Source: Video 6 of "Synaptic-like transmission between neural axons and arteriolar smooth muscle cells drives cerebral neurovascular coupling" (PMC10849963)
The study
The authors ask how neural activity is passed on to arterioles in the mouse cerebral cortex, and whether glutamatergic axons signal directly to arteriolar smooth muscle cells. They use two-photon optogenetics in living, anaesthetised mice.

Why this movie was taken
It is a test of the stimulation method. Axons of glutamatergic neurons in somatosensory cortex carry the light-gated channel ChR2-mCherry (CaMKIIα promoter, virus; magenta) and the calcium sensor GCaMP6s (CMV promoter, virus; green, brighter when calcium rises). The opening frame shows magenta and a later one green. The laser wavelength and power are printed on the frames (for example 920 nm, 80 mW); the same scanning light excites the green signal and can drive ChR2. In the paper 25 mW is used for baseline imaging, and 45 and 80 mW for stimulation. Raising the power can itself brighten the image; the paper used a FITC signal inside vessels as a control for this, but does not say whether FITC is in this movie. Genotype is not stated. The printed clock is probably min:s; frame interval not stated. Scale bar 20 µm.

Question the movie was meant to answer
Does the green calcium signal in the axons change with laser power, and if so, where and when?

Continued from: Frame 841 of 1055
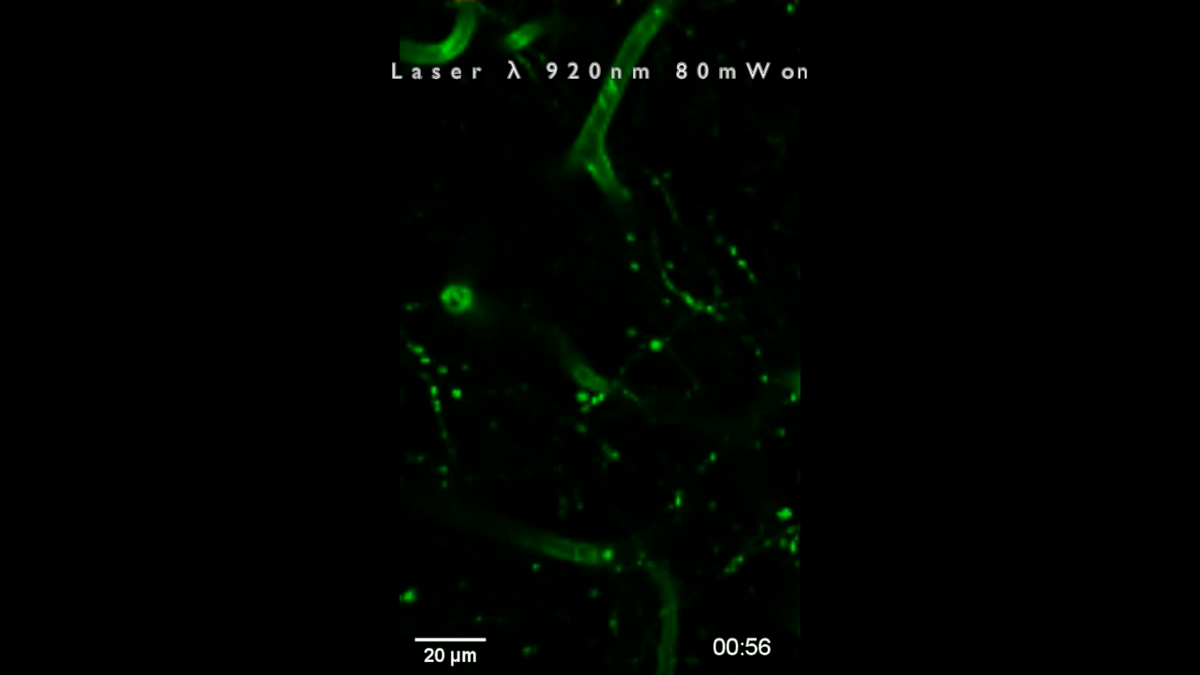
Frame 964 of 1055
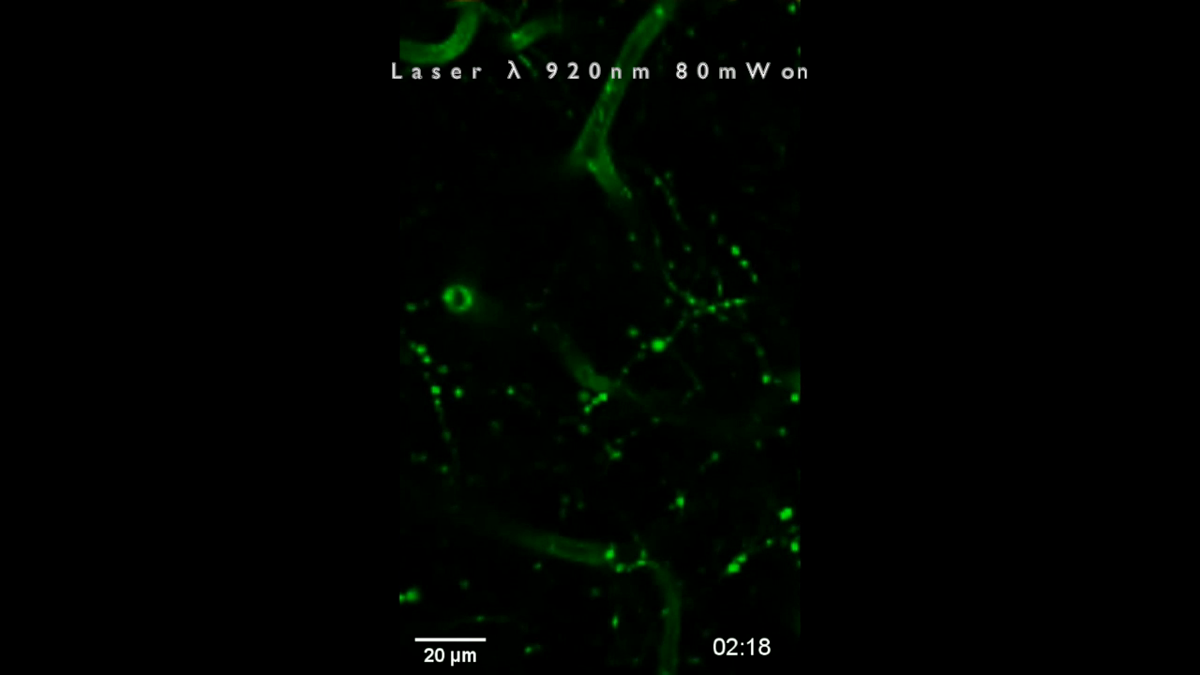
One axon produces the most extensive calcium transient yet at constant 80 mW. The fibre running from beside the oval patch to the main fibre gains brighter beads by 01:09, lights up along roughly 40 µm at 01:22, including the thin stretches between varicosities, and is back to separate beads by 01:37. GCaMP6s throughout the shaft suggests a strong burst of spikes loading the whole axon. Apart from the large bead, the map shows little ChR2-mCherry along it, so it may have been out of the map's plane, carry little channel, or be driven by the network or spontaneously. Its apparent thickening is probably brightness and blur, not swelling.

Other fibres surge separately. A short process crossing the bend of the lower vessel flares from about 01:06 to 01:33, just before and during this event; a thin fibre below the oval patch lights at 01:26; and a rod-like stretch near the field edge strengthens to a peak at about 02:01. The main fibre's curved stretch, bright at 00:56, stays dim at 01:22, so the two are probably separate axons or differently active branches.

The long vessel and the oval patch dim steadily by a further quarter while the axons stay bright, which argues against stronger excitation but fits continuing focal drift or bleaching. No vessel clearly changes width beyond small apparent shifts that such drift would produce.

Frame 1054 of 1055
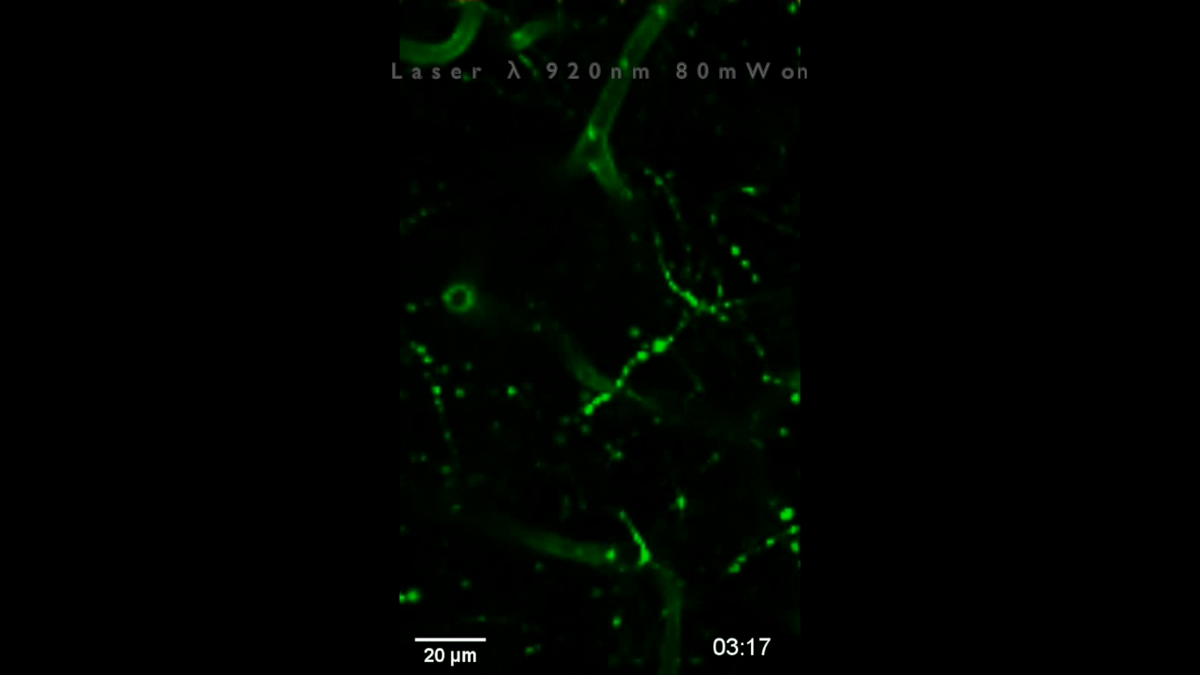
The axons keep firing in separate episodes through a third minute at 80 mW, so sustained drive has neither silenced nor synchronised them. The main fibre's curved stretch surges at 02:28 together with a short fibre near the field edge; the main fibre rises again at about 02:43 and eases by 02:48. A short upright fibre beside the crossing point peaks at about 03:01. A process about 15 µm long beside the lower vessel's bend, lying on ChR2-mCherry, emerges from 02:48, is strong by 03:08 and stays lit. By 03:17 the oblique fibre beside the oval patch lights again over roughly 30 µm while the main fibre rebrightens. This joint rise weakens my case for separate axons: they could share a parent or merely coincide.

The area of bright beads is now about twice that at the start of 80 mW, while the long vessel has lost about half its brightness. More excitation cannot explain opposite changes, but slow focal drift could contribute to both. The brief local GCaMP6s surges are better evidence, and repeated ChR2-driven bursts are probable. Without a ChR2-free control or a return to 25 mW, spontaneous activity and elapsed time remain possible contributors. The ring looks slightly smaller and the long vessel slightly wider than before, which with this dimming fits drift better than vasomotion. These capillary-like vessels do not test arteriolar responses.

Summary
Glutamatergic axons carry ChR2, which depolarises them in light. Action potentials or sustained depolarisation can then open calcium channels, and GCaMP6s reports the calcium slowly. The opening mCherry map showed beaded, probably varicose, processes, and about three quarters of the GCaMP6s beads lie on them, far more than by chance. At 25 mW the axons stayed near rest to at least 02:54, with only rare one-scan brightenings.

At 45 mW, signals were brief and local, and grew more frequent: a bead row at 00:42, a process beside the oval patch at 01:07, a cluster at 01:36, several fibres overlapping between 02:05 and 02:24, and repeated bursts in one fibre from 02:52 to 03:08. At 80 mW, many beaded fibres were lit within about 12 s. Under constant power, separate surges followed at 00:56, 01:18, 01:22 (the most extensive, about 40 µm), 02:28, 03:08 and 03:17. Repeated ChR2-driven spike bursts on raised calcium are the likely explanation.

The capillary-like vessels had dark cores that filled for single scans, probably plasma dye passing between red cells, although wall labelling may add to the rim. They dimmed during 80 mW, the long vessel by about half, and showed no convincing change in width.

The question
Yes for a change with power, but not for its cause. Axonal calcium signals were more frequent and widespread at greater power: by one criterion, roughly 4, 50 and 140 sharp local brightenings at 25, 45 and 80 mW in just under three minutes each. They arose in a subset of beaded fibres at 45 mW (frames 523–766) and across many fibres from the first seconds of 80 mW (frames 774–1054), compared with 25 mW (frames 215–457). Surges at constant power, without matching vessel flares, show that some changes are not excitation alone.

The movie does not prove that ChR2 caused them or give a precise onset. Cross-fades hide the transitions. Focus shifted at the 80 mW switch, as the changed vessel shapes show, so part of that step may be fibres coming into focus. Display gain may differ, and the dimming vessels are a poor control. Activity also grew with time within 45 and 80 mW, power was never returned to 25 mW, and no ChR2-free axons were shown. Another recording of this study shows axonal calcium events before stimulation, so spontaneous firing is expected.

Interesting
First, axons surge at different times under constant power, yet several overlapped at about 02:16 at 45 mW. This could reflect different thresholds, channel density or network input. The timing is clear, its cause is not. Randomised power steps with glutamate receptor blockers, then tetrodotoxin, would help separate these.

Second, one curving fibre at 45 mW lights in different stretches in different episodes: its lower end alone at 01:58, mainly its middle at 02:59, and both by 03:06. Boutons of a single cortical axon can differ in calcium handling (PMC4948842), but local ChR2 drive or two overlapping fibres are possible. I am moderately sure of the pattern. Faster volumetric imaging with a calcium-insensitive reference would test it.

Third, the fibre with the most extensive surge, at 01:22, has little ChR2-mCherry in the map apart from one bead, while the process beside the lower vessel, which also surged, lies on mCherry. The first may have been outside the map's plane, carry little channel, or be recruited through the network. My confidence is moderate for the mismatch and low for its cause. Simultaneous two-colour volumes during stimulation, followed by staining for axonal markers and GCaMP, would distinguish these.

